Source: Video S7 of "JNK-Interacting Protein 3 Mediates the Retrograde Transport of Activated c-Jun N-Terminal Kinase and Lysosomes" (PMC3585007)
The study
The authors image tagged cargos moving in sensory axons of the posterior lateral line (pLL) in intact, living zebrafish, and test what the scaffold protein Jip3 (JNK-interacting protein 3) does in axonal transport. The jip3nl7 mutant has a premature stop codon and is likely a null.

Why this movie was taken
It is the mutant half of a pair; the wildtype counterpart is Video S6. A jip3nl7 embryo at 2 days post-fertilization expresses the kinase JNK3 fused to mEos (shown in white/grey) from a neuron-specific neurod promoter, mosaically, so that few pLL neurons are labelled. Single panel: a proximal portion of a pLL axon, in an embryo mounted in agarose with tricaine, on a confocal microscope, one plane, at about 3-5 frames per second. The printed clock is in seconds, 0 to about 109 s. Scale bar 10 µm. In related movies of the paper the head is to the left, so anterograde (away from the cell body) is left to right; this is not stated for this movie. An overlaid arrowhead may mark a particle.

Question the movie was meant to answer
In an axon lacking Jip3, do JNK3-mEos puncta move, in which directions, and how often?

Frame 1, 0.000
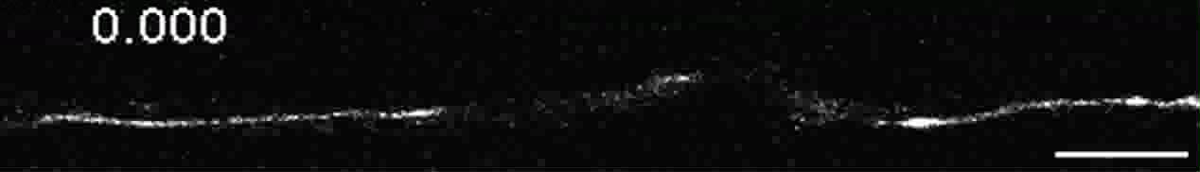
A sensory neuron of the posterior lateral line extends this axon from its ganglion behind the ear along the trunk, and almost everything the distal axon needs travels along its microtubules. Kinesins carry cargo outward toward the plus ends, and dynein carries cargo back to the cell body. Jip3 is known from other work to bind JNK and to contact both kinesin-1 and the dynein machinery, so it could link the kinase to a motor in either direction. This axon lacks Jip3, and JNK3-mEos reports where the kinase sits, so the test is whether JNK3 still moves, and which way.

At the start, JNK3 fills roughly 90 µm of axon as a thin, nearly continuous line, with denser patches, the brightest in the stretch just beyond the central bend. The diffuse part is probably soluble kinase. The patches could be JNK3 on stalled or paused membranes, slight swellings of the axon, or simply stretches in best focus. The axon fades around the bend probably because it leaves the single focal plane, so these gaps should not be read as missing JNK3 or a broken axon. One frame cannot tell moving puncta from stationary ones, and direction along the axon remains an assumption.

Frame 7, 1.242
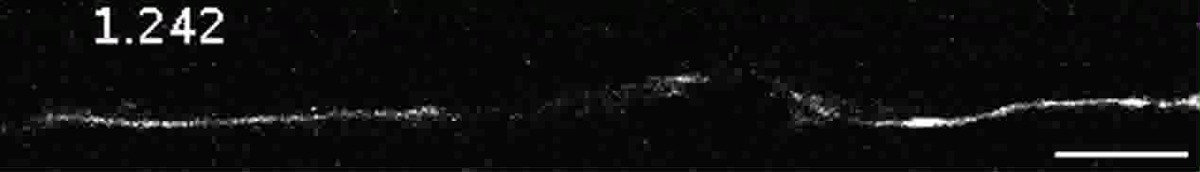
The bright axon shows no travelling JNK3 cargo in these 1.2 s. The dense JNK3 patch just beyond the bend, the one farther along that same stretch and the one ending the near segment all keep their places, and their small changes in outline are no larger than frame-to-frame noise. Fast axonal transport typically runs at around 1 µm/s or more, so a motor-driven punctum should have shifted by about a micrometre. These patches are therefore probably paused or anchored cargo, or kinase pooled in slight swellings.

A much dimmer JNK3 speck does shift, about 1 µm to the side of the near segment. It moves roughly 1.3 µm away from the bend, a motor's pace, though it is close to the noise and must persist to count. It probably lies in a second, weakly labelled axon of the same nerve, which would lack Jip3 too.

This says little yet about losing Jip3, since cargos pause in healthy axons as well. Faint JNK3 signal intermittently traces the arc over the bend, which supports a continuous axon lying partly out of focus there.

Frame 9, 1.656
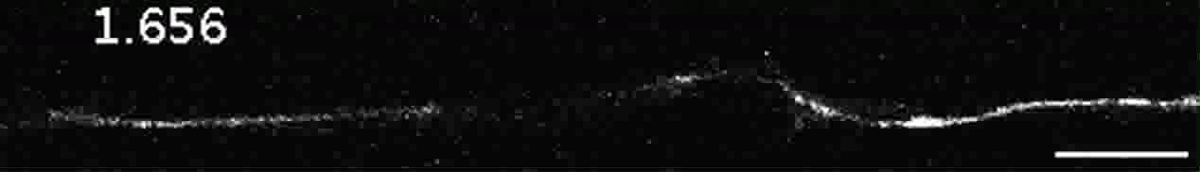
JNK3 cargo in the bright axon still shows no net travel: the dense patch just beyond the bend and the one farther along hold their places over these 0.4 s, which extends the case that they are paused or anchored. The dim speck beside the near segment is too blurred here to follow.

The axon descending from the bend does change, its JNK3 signal tightening from a fuzzy smear into a thin line, but this is probably not kinase arriving. About 5 µm sharpens almost together within 0.4 s, and a carrier would need more than 10 µm/s to sweep that length, well beyond the few µm/s of fast axonal transport. The whole stretch beyond the bend brightens with it while the near segment loses about a quarter of its signal. A slight tilt of the axon through the focal plane, perhaps as the embryo twitches or settles in the agarose, explains both sides better. The smoother line over the bend again supports one continuous axon there.

The interval is still too short to judge how losing Jip3 affects JNK3 movement.

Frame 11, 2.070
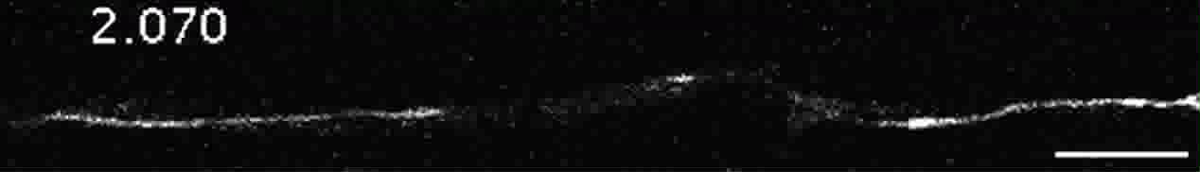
JNK3 still makes no visible net journey along the bright axon: the dense patch just beyond the bend, the one farther along and the short bright stretch before the crest all stay within about a micrometre of their places, with only flicker in outline. The dim speck beside the near segment shows faintly again, a little farther from the bend than it began.

The axon descending from the bend loses its thin JNK3 line and blurs back to a smear within 0.4 s, while the near segment brightens and sharpens along much of its length. This quick reversal strengthens the earlier reading that the axon is tilting through the focal plane, because kinase that had been delivered there should not vanish so fast, and no punctum is seen leaving. One swing cannot show whether a pulse, a twitch or settling of the embryo moved it.

For the Jip3 question, brightness changes in these stretches therefore cannot count as transport; only a punctum that keeps advancing over several frames can.

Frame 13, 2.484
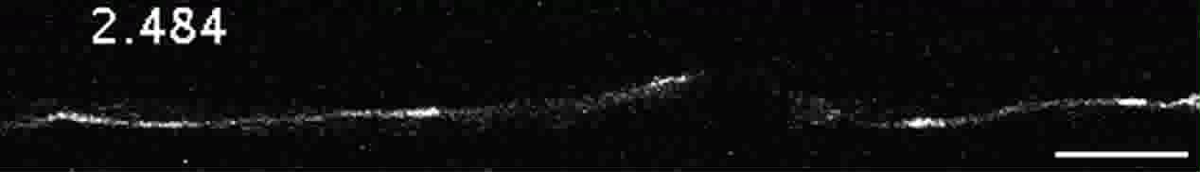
JNK3 still makes no resolvable journey along the bright Jip3-deficient axon. The dense patch just beyond the bend, the one farther along and the one ending the near segment keep their places to within a few tenths of a micrometre, so about 2.5 s have now passed without a clear run among them. The dim speck beside the near segment remains the only candidate carrier.

JNK3 signal does fill in along the limb rising toward the bend, over roughly 15-20 µm, while the crest fades and the line between the two far patches thins. Kinase crossing that limb in 0.4 s would need to travel about 40 µm/s, far too fast for a motor, so the axon is probably still tilting through the focal plane. The far patches remain distinct as the line around them dims, which suggests a real local concentration of JNK3, though paused cargo and a slight swelling would look alike.

The wait is still too short to count as a transport defect, since even a healthy axon may go seconds between visible carriers.

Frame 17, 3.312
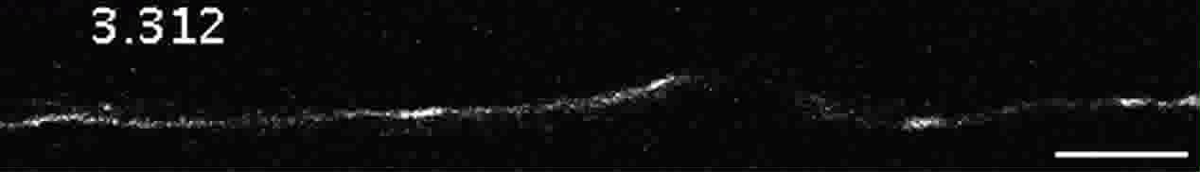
A dim JNK3 carrier is travelling beside the near segment of this Jip3-deficient axon. About 1 µm to the side, it advances roughly 0.8 µm away from the bend in 0.8 s and is now sharp enough to follow from frame to frame. That is a motor's pace, while the bright axon next to it does not shift. The carrier probably runs in a second, weakly labelled axon of the same nerve, since expression is mosaic. If the head lies to the left, this is retrograde travel, probably by dynein.

In the bright axon, the dense patch just beyond the bend and the one ending the near segment hold their places. The far patch starts to look double, its bend-side part easing about 0.2 µm toward the bend, which is still within what flicker could do. The rising limb keeps the fuller signal it gained earlier, with no punctum travelling through it.

The movement already shows that JNK3 can probably still ride a motor without Jip3, but says nothing about how often.

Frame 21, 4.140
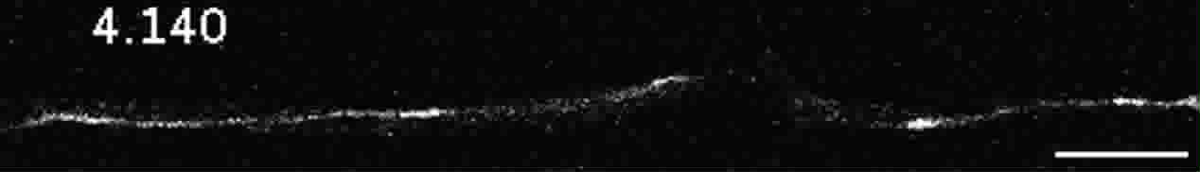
The far JNK3 patch in this Jip3-deficient axon is beginning to split. Its bend-side part creeps about 0.4 µm toward the bend in 0.8 s while the rest stays put, so it is probably a carrier starting to pull away from a parked pool. The dim carrier beside the near segment slows, advancing only a few tenths of a micrometre.

The dense patch just beyond the bend and the one ending the near segment have held their places for about 4.1 s. Persistence itself is informative: a small soluble protein typically diffuses several µm²/s or more in cytoplasm, so an unbound excess of kinase 2-3 µm long should spread out within about a second. These patches therefore probably mark JNK3 held on membranes or cytoskeleton, or a locally wider axon that simply contains more cytoplasm.

The near segment sharpens while the lower part of the rising limb becomes dimmer and more diffuse, reversing its earlier fill-in, as expected if the axon is tilting through focus. Dim carriers in that limb could be missed.

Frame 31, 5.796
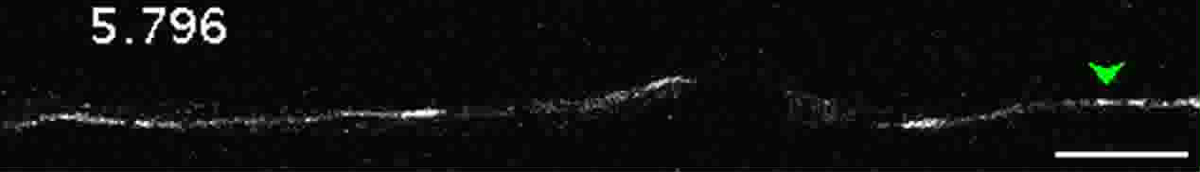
A bright JNK3 carrier breaks away from the far patch of this Jip3-deficient axon. A compact punctum advances about 1.4 µm toward the bend, nearly all of it by 5.4 s, at close to 1 µm/s, then stops; an arrowhead now marks it. The rest of the far patch stays in place, as does the patch beyond the bend, so tissue motion alone cannot explain the shift.

If the head lies to the left, as in related movies, this is retrograde travel, probably by dynein on a vesicle carrying the kinase. In the paired wildtype axon, the particle marked as retrograde crosses the view in this same direction. The speed fits a motor, and the stop may be a pause. Part of the far patch was therefore a paused carrier and not fixed structure.

The dim carrier beside the near segment also moves on, by about 1 µm in the same direction. Two carriers moving without Jip3 suggest that it is not strictly required for JNK3 to move, though this cannot show how often movement occurs.

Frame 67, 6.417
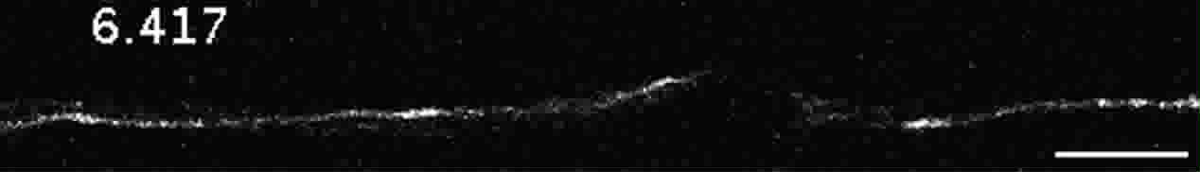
The bright JNK3 carrier that had moved toward the bend is now paused. Over 0.6 s its core stays within about 0.2 µm of its earlier place, although a run at 1 µm/s would have shifted it by roughly 0.6 µm. The mass it left behind also holds still, so the gap between them neither widens nor closes. This supports the earlier reading of a pause after a short run of about 1.4 µm.

The motor may have let go of its microtubule, met an obstacle or been balanced by an opposing motor, and the movie cannot separate these. Losing Jip3 could make such pauses more common, but carriers in healthy axons also stop and start.

The dim carrier beside the near segment keeps going meanwhile, about 0.6 µm farther from the bend, so the two move independently. The patch beyond the bend remains anchored.

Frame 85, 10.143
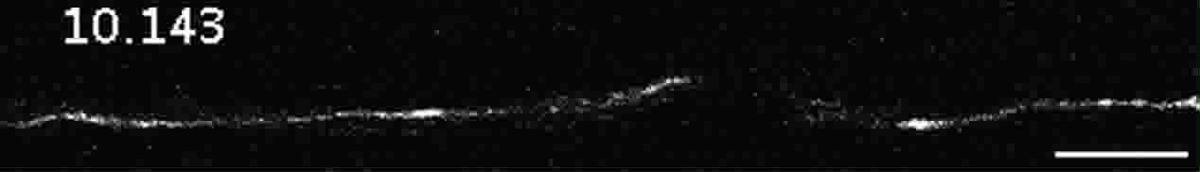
The bright JNK3 carrier that made the short run toward the bend stays paused. Its core holds to within a few tenths of a micrometre over these 3.7 s, when a steady 1 µm/s run would have taken it nearly 4 µm. The stop now exceeds 4 s, so the carrier may be held by more than a momentary motor slip, perhaps tethered to the microtubules or to a stationary organelle. The patch beyond the bend and the one ending the near segment remain anchored.

The dim carrier beside the near segment travels about 4 µm farther from the bend and leaves the view by about 9 s, having covered some 9 µm at an average near 1 µm/s. An even fainter speck on the other side of that segment appears to drift the same way at a similar speed. If the head lies to the left, both are retrograde.

Signal along the bright axon has been steady since about 3.5 s, so the early brightness swings were probably a single settling or twitch and not a heartbeat. Long pauses would fit a poorly engaged motor without Jip3, but only comparison with wildtype axons could show that.

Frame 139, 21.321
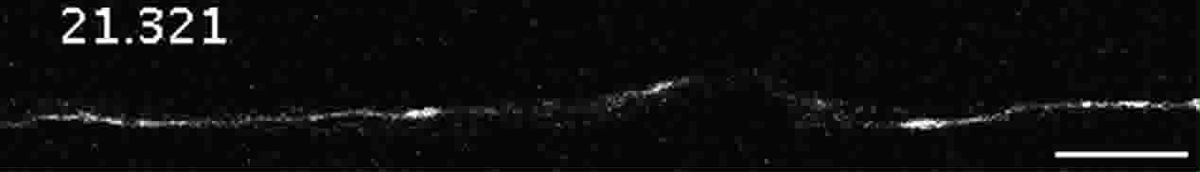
The bright JNK3 carrier stays parked until about 20 s and then sets off again toward the bend. Its stop lasts roughly 14 s, with less than 0.3 µm of wander, and in the last second of this interval it covers about 1 µm at a motor's pace. A hold that long followed by an abrupt start suggests that the motor was inactive or the cargo tethered, and that something released it. The JNK3 it left behind in the far patch does not move with it.

The patch beyond the bend and the one ending the near segment keep their places to within a few tenths of a micrometre. After about 21 s a momentary pause is an unlikely explanation for them; JNK3 on anchored membrane or pooled in slight swellings fits better. The very faint speck beside the near segment can be followed until about 14 s and is then lost.

A bright carrier at 1 µm/s would take over a minute to cross this axon and should have been noticed. Sparse movement fits impaired transport without Jip3, but does not establish it.

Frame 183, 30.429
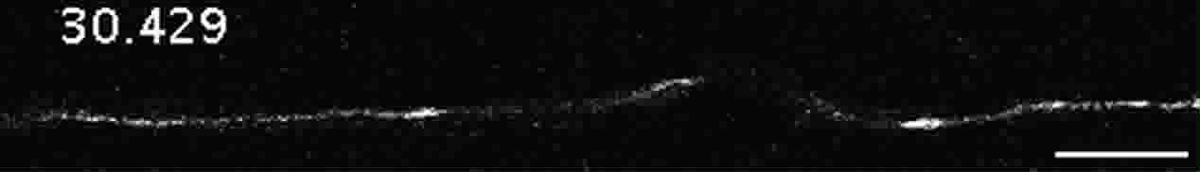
The JNK3 carrier runs about 3.3 µm toward the bend and then turns back. It covers that distance between 21.3 and 24.4 s at roughly 1.1 µm/s, a motor's pace, and stalls where the axon begins to descend toward the anchored patch. If the head lies to the left, dynein is probably pulling it retrogradely. The remaining JNK3 of the far patch and the patch beyond the bend stay put, which argues against tissue motion.

From about 26.5 s the punctum backs away from the bend by about 1.1 µm over 4 s, at only 0.3 µm/s, and the shift is steady enough to be a real reversal. A kinesin on the same vesicle could be pulling it the other way; purified dynein and kinesin together on vesicles are enough to give runs, pauses and reversals (PMC10662051). A weakly held cargo dragged passively is the alternative.

JNK3 can therefore still engage a motor without Jip3 and probably carries motors of both kinds. Whether its pausing and turning exceed wildtype remains open.

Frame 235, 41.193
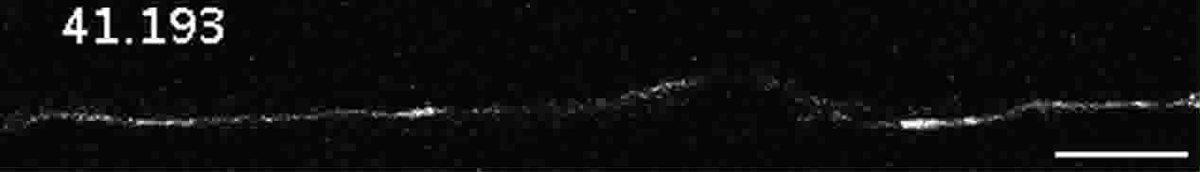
The JNK3 carrier reverses once more and makes its longest advance, about 6.6 µm toward the bend in some 10 s, ending within a few µm of the anchored patch. It moves down the sloping stretch of axon at a fairly even 0.65 µm/s, without an obvious stop on the way, and halts at about 41 s.

The anchored patch and the JNK3 left farther along stay within about a third of a micrometre of their places, so this is cargo moving within the axon. If the head lies to the left, dynein is probably hauling it retrogradely. The pace is below the roughly 1 µm/s of its earlier runs, perhaps because fewer motors are engaged or kinesin on the same cargo resists.

A motor can therefore move JNK3 over several µm without Jip3. Still, only this one carrier has clearly moved in the bright axon in 41 s, besides the dim ones seen earlier beside the near segment.

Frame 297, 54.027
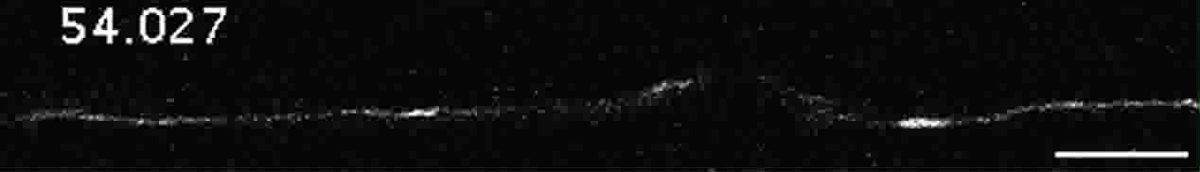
The JNK3 carrier reaches the far edge of the anchored patch beyond the bend and parks there. It holds still, a few µm short, until about 44.4 s, then covers 1.5 µm by 46 s at about 1 µm/s. From then on it forms a lobe on the far side of the patch, about 2 µm from the patch's brightest part, and creeps only a few tenths of a micrometre by 54 s. Crowded organelles or a local microtubule gap could block its path, as could also hold the anchored JNK3.

A second, much dimmer JNK3 carrier passes alongside. It runs about 9 µm toward the bend between roughly 43.5 and 52 s, at about 1 µm/s, a micrometre to the side of the anchored patch and without stopping at it, so it probably lies in a neighbouring, weakly labelled axon. It then enters the poorly focused limb and slows. Its direction matches the bright carrier's, retrograde if the head lies to the left.

The JNK3 left farther along dims to little more than the axon around it but stays in place; bleaching, focus or slow dispersal could explain this. The near-segment patch stays put.

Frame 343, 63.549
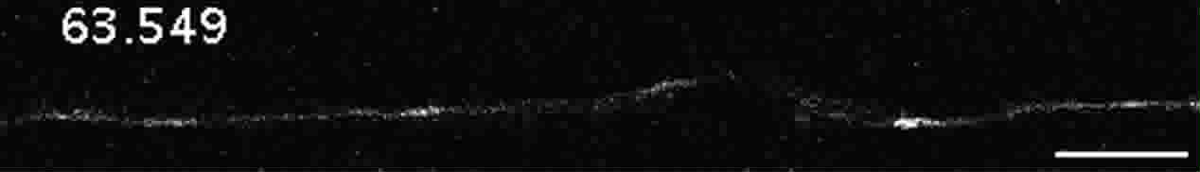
The JNK3 carrier pushes into the anchored pool and merges with it. It waits at the pool's far edge until about 56 s, then moves roughly 2.3 µm through the pool toward the bend by 60 s, at about 0.6 µm/s, and stops where the parked JNK3 is densest. The pool shortens as the far lobe joins the rest, while its bend-side edge shifts only a few tenths of a micrometre. The pool therefore did not block the carrier outright, but nothing clearly emerges on the bend side. Cargo may dock there, or the track may end: microtubule ends can make axonal vesicles pause (PMC7873188).

The dim carrier that passed beside the pool is now in the descending limb, the speck seen there at about 57 s. It has nearly stopped, covering only about 2 µm in 8 s, and fades by about 63 s, perhaps into poor focus.

The near-segment patch keeps its place while dimming, probably by bleaching or a slow focus drift. Pausing and movement thus alternate without Jip3, as they may in healthy axons.

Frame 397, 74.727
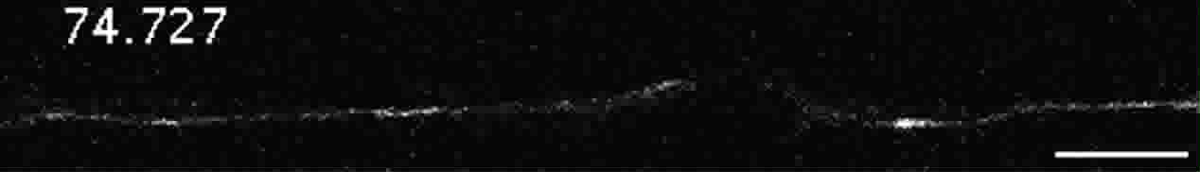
JNK3 makes a clear round trip out of the anchored pool. A punctum leaves its dense part at about 64 s and travels roughly 2.5 µm away from the bend by 69 s, at about 0.5 µm/s, then turns and is back by about 71.6 s at nearly 1 µm/s. It is probably the carrier that merged earlier, though another vesicle from the pool would look the same. The dense part and the bend-side edge hardly move meanwhile, so neither focus nor tissue motion explains it.

The outward leg runs away from the bend, which is anterograde if the head lies to the left, so a kinesin probably still pulls this JNK3 cargo without Jip3. The quick return suggests that dynein regains control, a tug-of-war in which neither motor carries the cargo far.

The near-segment patch keeps its place but dims, and a separate JNK3 spot becomes visible about 3 µm away from it, on the side farther from the bend, without a track leading to it. The JNK3 left farther along remains faintly in place.

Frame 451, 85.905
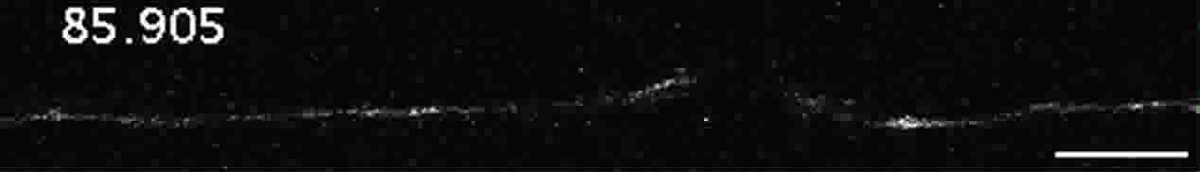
JNK3 is parked again in this Jip3-deficient axon, with no run in 11 s. The anchored pool beyond the bend, now holding the returned punctum, shows a single dense core that keeps within about half a micrometre, and nothing emerges on either side. Since its round trip the carrier has rested about 14 s, no longer than its earlier stop near the far patch, so a stop of this length does not mean permanent capture.

The pool's bend-side edge has edged about 0.3 µm toward the bend, far too slowly for steady motor transport; slow creep of the whole pool is possible. The near-segment patch keeps its place and continues to dim, and the newer JNK3 spot beside it slips about 1 µm farther from the bend over the interval, also much slower than a motor run.

No new carrier visibly enters the pool from farther along. Movement over long distances remains rare here, but wildtype frequency is needed to link that to Jip3.

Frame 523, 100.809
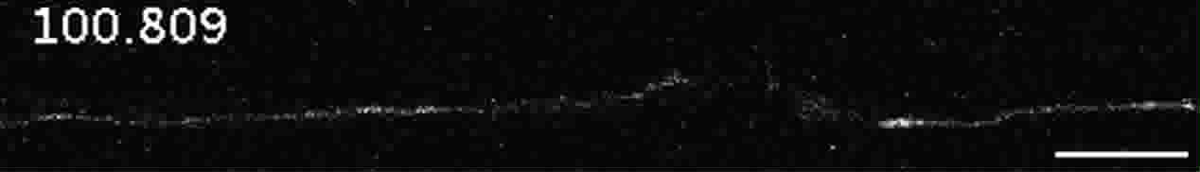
JNK3 makes a second round trip out of the anchored pool. From about 87 s a punctum moves roughly 3 µm away from the bend, at about 0.5 µm/s, turns at about 94 s and is back by 97.3 s at about 1 µm/s. The trip repeats the earlier one in length, timing and turning point, so something may mark that point, or the cargo may be tethered to the pool. If the head lies to the left, kinesin probably draws it out and dynein returns it. The outward drift could also be partly passive.

Fainter JNK3 moves elsewhere. Beside the rising limb, a dim punctum appears at about 95.5 s and travels some 2-3 µm away from the bend by 100 s, in the likely retrograde direction and probably in a neighbouring axon. Along the near segment, a broad, very faint JNK3 brightening advances the other way at about 0.8 µm/s from 88 s. It may be an out-of-focus anterograde carrier, but its width makes a focus change possible.

The near-segment patch holds its place. JNK3 therefore still moves both ways without Jip3, though the bright carrier gains no net distance.

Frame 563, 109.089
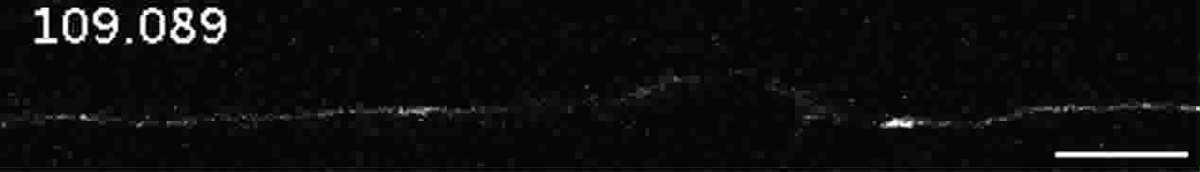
JNK3 in the anchored pool ends the movie parked, with no further trip in the last 8 s. The pool's brightest part stays within about half a micrometre. Its bend-side edge lies some 1.7 µm closer to the bend than at the start, and the patches on either side did not shift that way, so the pool itself has probably crept, at a few hundredths of a micrometre per second. Along the near segment, the broad faint brightening keeps advancing the other way until about 106 s.

Over 109 s, one bright carrier travelled about 16 µm toward and into the pool in stop-and-go steps, backed up once on the way, and it or another vesicle later made two round trips of about 3 µm. A few much dimmer carriers beside this axon moved in the same main direction, retrograde if the head lies to the left. Jip3 is thus not absolutely required for JNK3 to move either way, but it may help motors engage cargo often or carry it far. One mutant axon cannot show that without wildtype counts.

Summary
A lateral line sensory neuron supplies its long axon by motor transport, with kinesin carrying cargo outward and dynein carrying it back. This axon lacks Jip3, which can contact both systems. JNK3-mEos forms a diffuse, probably soluble background plus denser patches, most of which stay parked for 109 s. Brightness swings in the first 3.5 s are best explained by the axon shifting through focus.

One bright JNK3 carrier clearly travels. It separates from the far patch and moves about 1.4 µm toward the bend between 4.1 and 5.4 s. It pauses about 14 s, runs at about 1.1 µm/s until 24.4 s, backs up about 1.1 µm by 30.4 s, then advances 6.6 µm by 41 s at about 0.65 µm/s. It reaches the far edge of the anchored pool beyond the bend at 46 s and moves into it at 56-60 s, after roughly 16 µm. A punctum, probably the same carrier, then leaves the pool and returns twice, at 64-71.6 and 87-97.3 s, reaching about 3 µm away from the bend each time. Much dimmer carriers move beside this axon, probably in neighbouring axons.

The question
JNK3 puncta do move without Jip3, in both directions. Sustained travel of the bright carrier is toward the bend (4.1-5.4, 20-24.4, 30.4-41, 44.4-46 and 56-60 s). This is retrograde if the head lies to the left, and the particle marked retrograde in the wildtype movie crosses the view the same way. Opposite moves are short and slow: about 1 µm at 26.5-30.4 s, and about 3 µm at 64-69 and 87-94 s. Dim carriers beside the axon go in the likely retrograde direction at 0-9 and 43.5-52 s, and less certainly at 1-14 and 95.5-100 s. A broad faint brightening moving the other way at 88-106 s is only a possible anterograde carrier.

Frequency is least certain. Only one bright carrier makes a long journey in 109 s along about 90 µm. The wildtype axon shows several carriers over a similar time, including an anterograde run of about 17 µm at about 1 µm/s, and none like that is clear here. One axon of each is a tiny sample, so counts from many axons are needed.

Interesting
1. The carrier pauses at the edge of the JNK3 pool, enters it, and a punctum makes two nearly identical round trips out of it. The motion is clear; that the same carrier makes the trips is likely but unproven. A docking site, a tether or a microtubule end could set the limits. Photoconverting mEos in the carrier alone would show its identity; organelle and microtubule markers could identify the site.

2. The pool's bend-side edge ends about 1.7 µm nearer the bend, while the near-segment patch hardly shifts and the far patch moves slightly the other way. The pool probably creeps, far slower than a motor run. The shift is fairly certain, its cause unknown. Volumetric imaging with a membrane marker would separate movement from axon shape.

3. The carrier alternates motor-speed runs, long pauses and reversals, so it probably holds both dynein and kinesin. Purified dynein and kinesin on vesicles can produce such behaviour without other regulators (PMC10662051). Wildtype JNK3 carriers also slow, stop and turn, so the pausing alone does not point to Jip3. Comparing run lengths, pause durations and reversals in wildtype, mutant and Jip3-rescued axons, with dynein co-imaged, would test it.

